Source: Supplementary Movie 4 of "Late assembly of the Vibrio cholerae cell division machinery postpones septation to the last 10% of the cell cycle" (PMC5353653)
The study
The authors tag cell division proteins and cell pole proteins of V. cholerae, a comma-shaped bacterium, with fluorescent proteins and follow where they are in living cells as the cells grow on agarose pads.

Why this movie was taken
It compares two proteins in the same cell. FtsK-YGFP (green, top panel) marks FtsK, a DNA-transporting cell division protein; HubP-RFPT (red, bottom panel) marks HubP, a cell pole protein. Both fusions replace the native genes in strain N16961. The two panels appear to show the same field; the cell body is dark on a blue background, probably brightfield. Cephalexin (10 µg/ml), which inhibits FtsI and blocks cell wall constriction, is in the pad, so cells keep growing without dividing. Time-lapse at 30 °C; the matching figure uses one frame every 4 min, but the interval in this file is not confirmed. No clock or scale bar is visible.

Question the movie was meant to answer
Where and when do FtsK and HubP signals appear along a growing, non-dividing cell, and how do they compare in time and position?

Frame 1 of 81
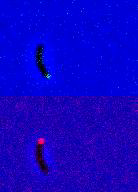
This newborn Vibrio cholerae cell still carries the polarity left by its last division: FtsK sits at one pole and HubP at the other. From other work, FtsK is a membrane-anchored DNA translocase that joins the division machinery at midcell and helps clear and resolve the chromosome termini before the septum closes. HubP is a transmembrane protein that gathers polar partners, including the ParA1 system that holds the chromosome 1 origin at the old pole. Each division turns a septum into two new poles, so a protein that arrives at the septum can be inherited as a polar mark.

Here the single short, curved cell has a compact HubP focus at one tip, probably the old pole, while the opposite tip has only faint HubP signal, if any. FtsK is concentrated at that opposite tip, most simply as a remnant of the septum that has just closed there, which would make it the new pole. No FtsK band or HubP focus is distinct at midcell, so the next division site does not yet look marked.

Cephalexin inhibits FtsI, so the cell should elongate without constricting. The test is whether, and in what order, FtsK and HubP still reach future division sites and the new pole when no septum can close.

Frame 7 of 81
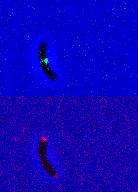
The cell has moved FtsK from its birth pole to the site where it would next divide. Polar FtsK fades over the first frames. By frame 4 it is no longer distinct at that pole, and a focus appears close to the cell's middle, slightly nearer the old pole, then strengthens and stays put. This supports reading the polar signal as a septal remnant, as time-lapse of FtsK in other *V. cholerae* cells also showed (PMC4177673). No focus travels along the cell, so FtsK molecules were probably released into the membrane and recaptured at midcell, perhaps joined by newly made protein.

In *E. coli*, FtsK needs the FtsZ ring but joins upstream of FtsI, and cephalexin does not prevent FtsK from reaching midcell in *V. cholerae* (PMC4177673), so recruitment here is expected; FtsZ itself is not labelled. The cell has lengthened by roughly a fifth without visible constriction.

HubP remains at the old pole, its brightness fluctuating between frames, and shows no midcell focus. FtsK therefore reaches midcell before detectable HubP. A trace of HubP at the new pole is too faint to count as accumulation.

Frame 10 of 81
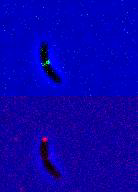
The cell is holding FtsK at the future division site while it keeps elongating, so recruitment has given way to maintenance. FtsK now spans the cell's width more clearly: a bright spot lies toward the inner curve and weaker signal reaches the outer edge, best seen in frames 9 and 10. That fits a ring around the membrane seen edge-on, probably with FtsK unevenly distributed in clusters, although a slight offset between the images could exaggerate the lopsidedness. Its brightness varies from frame to frame without a clear trend.

The cell lengthens slightly and FtsK stays near its middle, with no constriction, as expected if FtsI is inhibited but the upstream division scaffold persists.

HubP stays anchored at the old pole, and neither midcell nor the new pole gains signal above the background flicker. A resident FtsK band is therefore not enough to bring in detectable HubP promptly; HubP may need a later step in septum assembly, or more time.

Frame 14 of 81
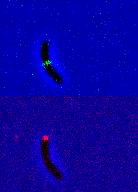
FtsK now forms a fuller band across the cell at the future division site. From frame 11 onward it reaches both the inner and outer curve, where before it was mostly one bright spot, as expected for a membrane ring seen edge-on. Its brightest part shifts between the edges and the middle from frame to frame, so the earlier bias toward the inner curve was not a stable asymmetry. FtsK clusters may be rearranging within the ring, as division proteins do in other bacteria, but noise and sampling this coarse could produce the same flicker.

The cell lengthens only slightly and does not narrow at the band, consistent with a division scaffold that persists while FtsI is inhibited. A faint FtsK speck near the new pole comes and goes, so it is not evidence of renewed polar accumulation.

HubP stays at the old pole, with none distinct at midcell. The lag behind FtsK therefore continues even with a band spanning the cell's width.

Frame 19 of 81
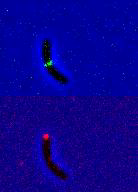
The cell keeps growing on both sides of a stable FtsK band, adding roughly a tenth to its length while the band stays about halfway between the poles. This balance suggests that wall is being inserted along both arms, although growth at the band itself can't be excluded. FtsK still spans the width, with its brightest part shifting between frames, so this is maintenance rather than a new recruitment step.

The two arms now meet at a sharper angle near the band. *V. cholerae* is naturally curved by the periplasmic filament CrvA, but uneven growth or friction with the agarose could also bend an elongating cell. The bend is not constriction: the cell body in the HubP panel remains continuous, without a clear waist.

HubP stays at the old pole. A faint trace near the bend in frame 19 and weak signal at the new pole remain within the flicker, so neither yet shows recruitment. HubP's lag behind FtsK continues.

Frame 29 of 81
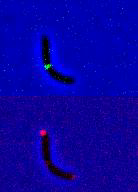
The cell is now loading HubP onto its new pole, while FtsK remains confined to the division site. A weak HubP signal shows at that tip in frame 22 and stays detectable in each later frame, reaching about a quarter of the old-pole signal from frame 25 onward, so it is accumulation rather than flicker. No septum has closed, so the existing pole is probably capturing newly made or diffusing HubP.

Growth continues strongly: the cell lengthens by about a fifth, and both arms extend on either side of the FtsK band, which stays near the middle. The band is brightest around frames 20 to 25 and then eases slightly. FtsK has formed no second band, so one division site still serves the longer cell. The band looks more compact in frame 29 than in frames 22 and 24, but there is no clear constriction.

HubP again leaves a faint trace at the bend in frame 29, matching the FtsK position. It is very weak or indistinct in the frames just before, so midcell recruitment remains unproven.

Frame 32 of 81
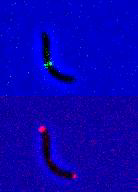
The cell has now established HubP at both poles without a septum having closed. The new-pole focus is clear in frame 30, dimmer in frame 31 and distinct again in frame 32, which confirms the loading seen earlier. It carries about half the old-pole signal, so polarity is reduced but not lost. Because no new pole has been made since birth, HubP must be reaching an existing tip. It is probably captured there from the membrane as diffusing or newly made protein, and the old pole shows no matching loss.

FtsK doesn't accompany HubP to that tip and stays in its single band at the bend. By frames 31 and 32 the band again reaches both cell edges, with two edge spots in frame 32, so the compact look in frame 29 was not the start of constriction.

HubP is probably also starting to reach this division site. A faint excess over the neighbouring cell body lies at the FtsK position in each frame from 29 to 32. It is unlikely to be FtsK light leaking into the HubP image, because the equally bright or brighter FtsK band of frames 15 to 24 left no comparable HubP signal. HubP would then follow FtsK to midcell by about 25 frames, though so weak an arrival cannot be dated exactly.

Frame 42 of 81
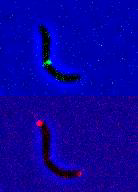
The cell keeps both HubP poles and its single FtsK division site while it grows on as a filament. It gains about a quarter in length, shared about equally between the arms, so FtsK stays near the middle. New curvature appears near the old-pole tip and along the new-pole arm. CrvA could be bending it, as in other *V. cholerae* filaments, but growth against the agarose is an alternative.

FtsK's hold on the site fluctuates. The band weakens to about half in frames 33 and 34, recovers by 36, weakens again in 40 and 41 and recovers by 42. Its bright part also shifts from the inner edge (34 and 35) to the full width (37) and the outer edge (39). The cell's total FtsK signal changes much less than the band does, and the arms carry more scattered FtsK in frames 40 and 41, so the band is probably exchanging FtsK with the membrane rather than only drifting in and out of focus. Scattered FtsK along the new-pole arm, still present in frame 42, could precede a second site, but it's not yet a band.

HubP recurs at the new pole, weaker than at the old pole. HubP also stays faintly at the bend through these frames, with a brief peak in 39. It does not build up, so a little HubP is probably held at the division site without yet accumulating.

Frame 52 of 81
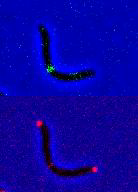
The cell nearly lets go of its midcell site, rebuilds it, and then gathers HubP there. In frames 43 and 44 the FtsK band loses most of its signal, while FtsK scatters along both arms and forms a weak cluster midway along the new-pole arm in 43. The band is back in 45 and reaches its strongest around frames 48 to 50. The cell's total FtsK falls only slightly, and the cell outline and HubP poles stay sharp, so temporary dispersal and reassembly is likelier than a focus loss. FtsK can therefore leave and retake a blocked site within a few frames. The specks on the new-pole arm still form no second band.

The new-pole HubP focus is weak in frame 42, fluctuates, then nearly matches the old pole in frames 50 and 52. The old pole has not dimmed appreciably, which favours capture of newly made HubP over transfer from it.

HubP at the bend steps up from the faint trace of the preceding frames to a spot from about frame 49, roughly three times stronger, at the FtsK position and still far weaker than either pole. HubP thus accumulates at midcell long after FtsK, with no division completed there. The cell lengthens by nearly another fifth, shared between both arms.

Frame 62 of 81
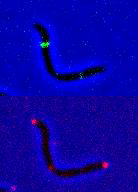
The cell has abandoned its blocked midcell division site and moved FtsK to new sites near the quarter positions. The first FtsK appears partway along the old-pole arm in frame 53, and by 54 FtsK is shared between a fading midcell band and this new band. By frame 55 the midcell band is nearly gone, and the new one strengthens into a full-width band. A weaker cluster forms midway along the new-pole arm from about frame 56, supporting the earlier hint of a site there. No signal migrates between sites and the cell's total FtsK changes little, so this suggests disassembly and recapture of much the same pool, probably following FtsZ to the middles of two cell-sized halves, perhaps between newly segregated chromosomes.

HubP stays at the bend after FtsK leaves, and no clear HubP spot marks the strong new FtsK band. The midcell trace is therefore genuine HubP rather than FtsK bleed-through, and its retention doesn't need concentrated FtsK. It may bind the wall made there, since HubP carries a peptidoglycan-binding LysM domain that is necessary and sufficient for its polar targeting (PMC8789113). HubP at the new pole now equals or exceeds the old pole, which looks dimmer in frames 60 and 62.

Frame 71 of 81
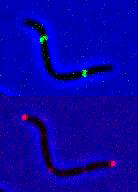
The cell now runs two division sites in parallel, one in each half. FtsK's weak cluster on the new-pole arm sharpens into a narrow band spanning the width by about frame 67 and is much brighter by frame 71. The old-pole-arm band persists without loss while the cell's total FtsK rises by about two thirds, so newly made FtsK probably fills the second site. Why the old-pole half led is unclear; the two sites may compete for limited FtsZ.

The cell lengthens by nearly a fifth, and each band keeps its relative place, a little poleward of the quarter position, with growth on either side. At the younger band the cell body becomes paler and narrower than its neighbouring stretches as FtsK accumulates, settling by about frame 66. This looks like a shallow constriction that has stalled, which weak residual FtsI activity or an early step independent of FtsI could produce, although a local drop in cell density is an alternative. FtsK doesn't return to the bend.

HubP keeps a weak spot at the abandoned site, fainter here than in the 50s. A trace at the younger FtsK band recurs in frames 68 to 71, too faint to exclude light leaking from the bright FtsK band. The old pole is bright again, so its dimming in frames 60 and 62 was fluctuation, not loss of HubP.

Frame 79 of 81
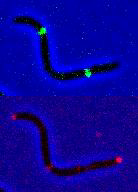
The cell keeps both quarter-position FtsK sites while HubP builds up again at the midcell site that FtsK left. The younger FtsK band on the new-pole arm now matches the older one, so the two halves are equally equipped. The cell lengthens by about another 15% in proportion, leaving each band near its quarter position. The shallow, pale waist at the younger band neither deepens nor closes, which fits FtsI inhibition downstream of FtsK recruitment.

HubP is present at the bend in each frame from 73 to 79, about halfway between the FtsK bands and roughly two to three times stronger than in the preceding frames. This supports a stable attachment there, probably to wall or membrane features left by the first attempt at division.

The older FtsK band still has no distinct HubP. It is only about 25 frames old, the same lag after which HubP first became detectable at midcell, so this absence does not yet distinguish the two sites. A faint HubP spot on the new-pole arm in frame 79 lies on the midcell side of the younger band, not on it, so it is not recruitment to that band.

Old-pole HubP dims from about frame 75 to roughly half while the new pole stays bright. The earlier dip recovered, so focus or fluctuation could explain this one too.

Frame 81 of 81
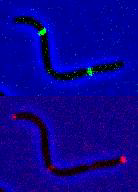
The cell ends the movie as an undivided filament, still holding FtsK at both quarter-position sites as it grows. It lengthens by only a few percent, and both FtsK bands change shape slightly without a trend. The pale, shallow waist at the younger band is unchanged, so the cell has not advanced towards closing it.

HubP stays at both poles and weakly at the bend, where FtsK hasn't returned. The HubP spot between the bend and the younger FtsK band is gone by frame 81, so it was probably flicker. The old pole remains at about half its earlier brightness; as this has lasted since about frame 75, a real shift is possible, but focus remains an alternative.

Across the movie, FtsK reached midcell early and HubP followed about 25 frames later as a trace, then more strongly from about frame 49. HubP stayed after FtsK moved on. In this cell, HubP arrival therefore needed no completed constriction, though residual FtsI activity can't be excluded and the bend hides slight narrowing at midcell. FtsK probably tracks active division sites, while HubP probably recognises longer-lived wall or membrane features at sites prepared to become poles.

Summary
FtsK belongs to the division machinery, whereas HubP marks cell poles, and this filament separates their behaviour. At frame 1 the newborn cell carries FtsK at its probable new pole, as a septal remnant, and HubP at the old pole. By frame 4 FtsK has left the pole for midcell, where it forms a band spanning the cell's width by frame 14. Cephalexin blocks FtsI, downstream of FtsK recruitment, so the cell elongates to nearly five times its starting length without dividing. HubP loads onto the existing new pole from about frames 22–32. It appears at midcell as a faint but recurring trace from about frame 29 and strengthens from about frame 49. FtsK briefly disperses from midcell in frames 43–44 and returns, then abandons it for good at frames 53–55 and forms a band in the old-pole half. The new-pole half follows, with a cluster from frame 56 and a narrow band by frame 67, where the cell body develops a shallow waist that then stalls. Both bands persist to frame 81, while HubP stays at the poles and weakly at midcell. At the unconfirmed 4 min per frame, FtsK would switch sites after about 3.5 hours.

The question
The movie answers this partly: clearly for FtsK and polar HubP, less so for HubP at midcell. FtsK moves from the new pole to midcell by frame 4, then to near the quarter positions from frames 53–54 (compare frames 14, 62 and 81). HubP occupies the old pole throughout and the new pole clearly from about frame 30. At midcell it is detectable from about frame 29, roughly 25 frames after FtsK, becomes a clear spot from about frame 49, and outlasts FtsK there (frames 62 and 81). HubP leaves only a trace at the quarter sites, too weak to separate from FtsK light; the movie ends about 25 frames after the older of these bands forms, so a similar lag there cannot be excluded. This is one cell, without an untreated control carrying both markers.

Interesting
1. FtsK leaves the old site instead of simply adding new ones. The cell's total FtsK changes little during the switch, so much the same pool is probably re-used. The stalled machinery may have a limited lifetime, or new sites may compete for FtsZ; the brief dispersal in frames 43–44 suggests the first site was already unstable. The switch is clear, but its cause is a guess. Imaging FtsZ and chromosome termini with FtsK, while varying FtsZ levels, would test this.

2. HubP stays where FtsK has gone, so it may recognise altered wall left by the stalled site; its LysM domain is necessary and sufficient for polar targeting (PMC8789113). I'm fairly confident it is retained, but the spot also lies at the sharpest bend, so curvature is an alternative. Deleting the LysM domain, and comparing straight *crvA* mutant filaments, would separate these.

3. The younger FtsK site gains a pale, shallow waist as FtsK builds up (about frames 57–66), and then goes no further although the band keeps brightening. Constriction may begin with residual FtsI activity, or by an early step that needs no FtsI, and then stall. The local paling is clear, but calling it constriction is a moderate-confidence guess, because a local drop in cell density would look similar. Membrane or wall staining at higher resolution, over a range of cephalexin doses, would test this.

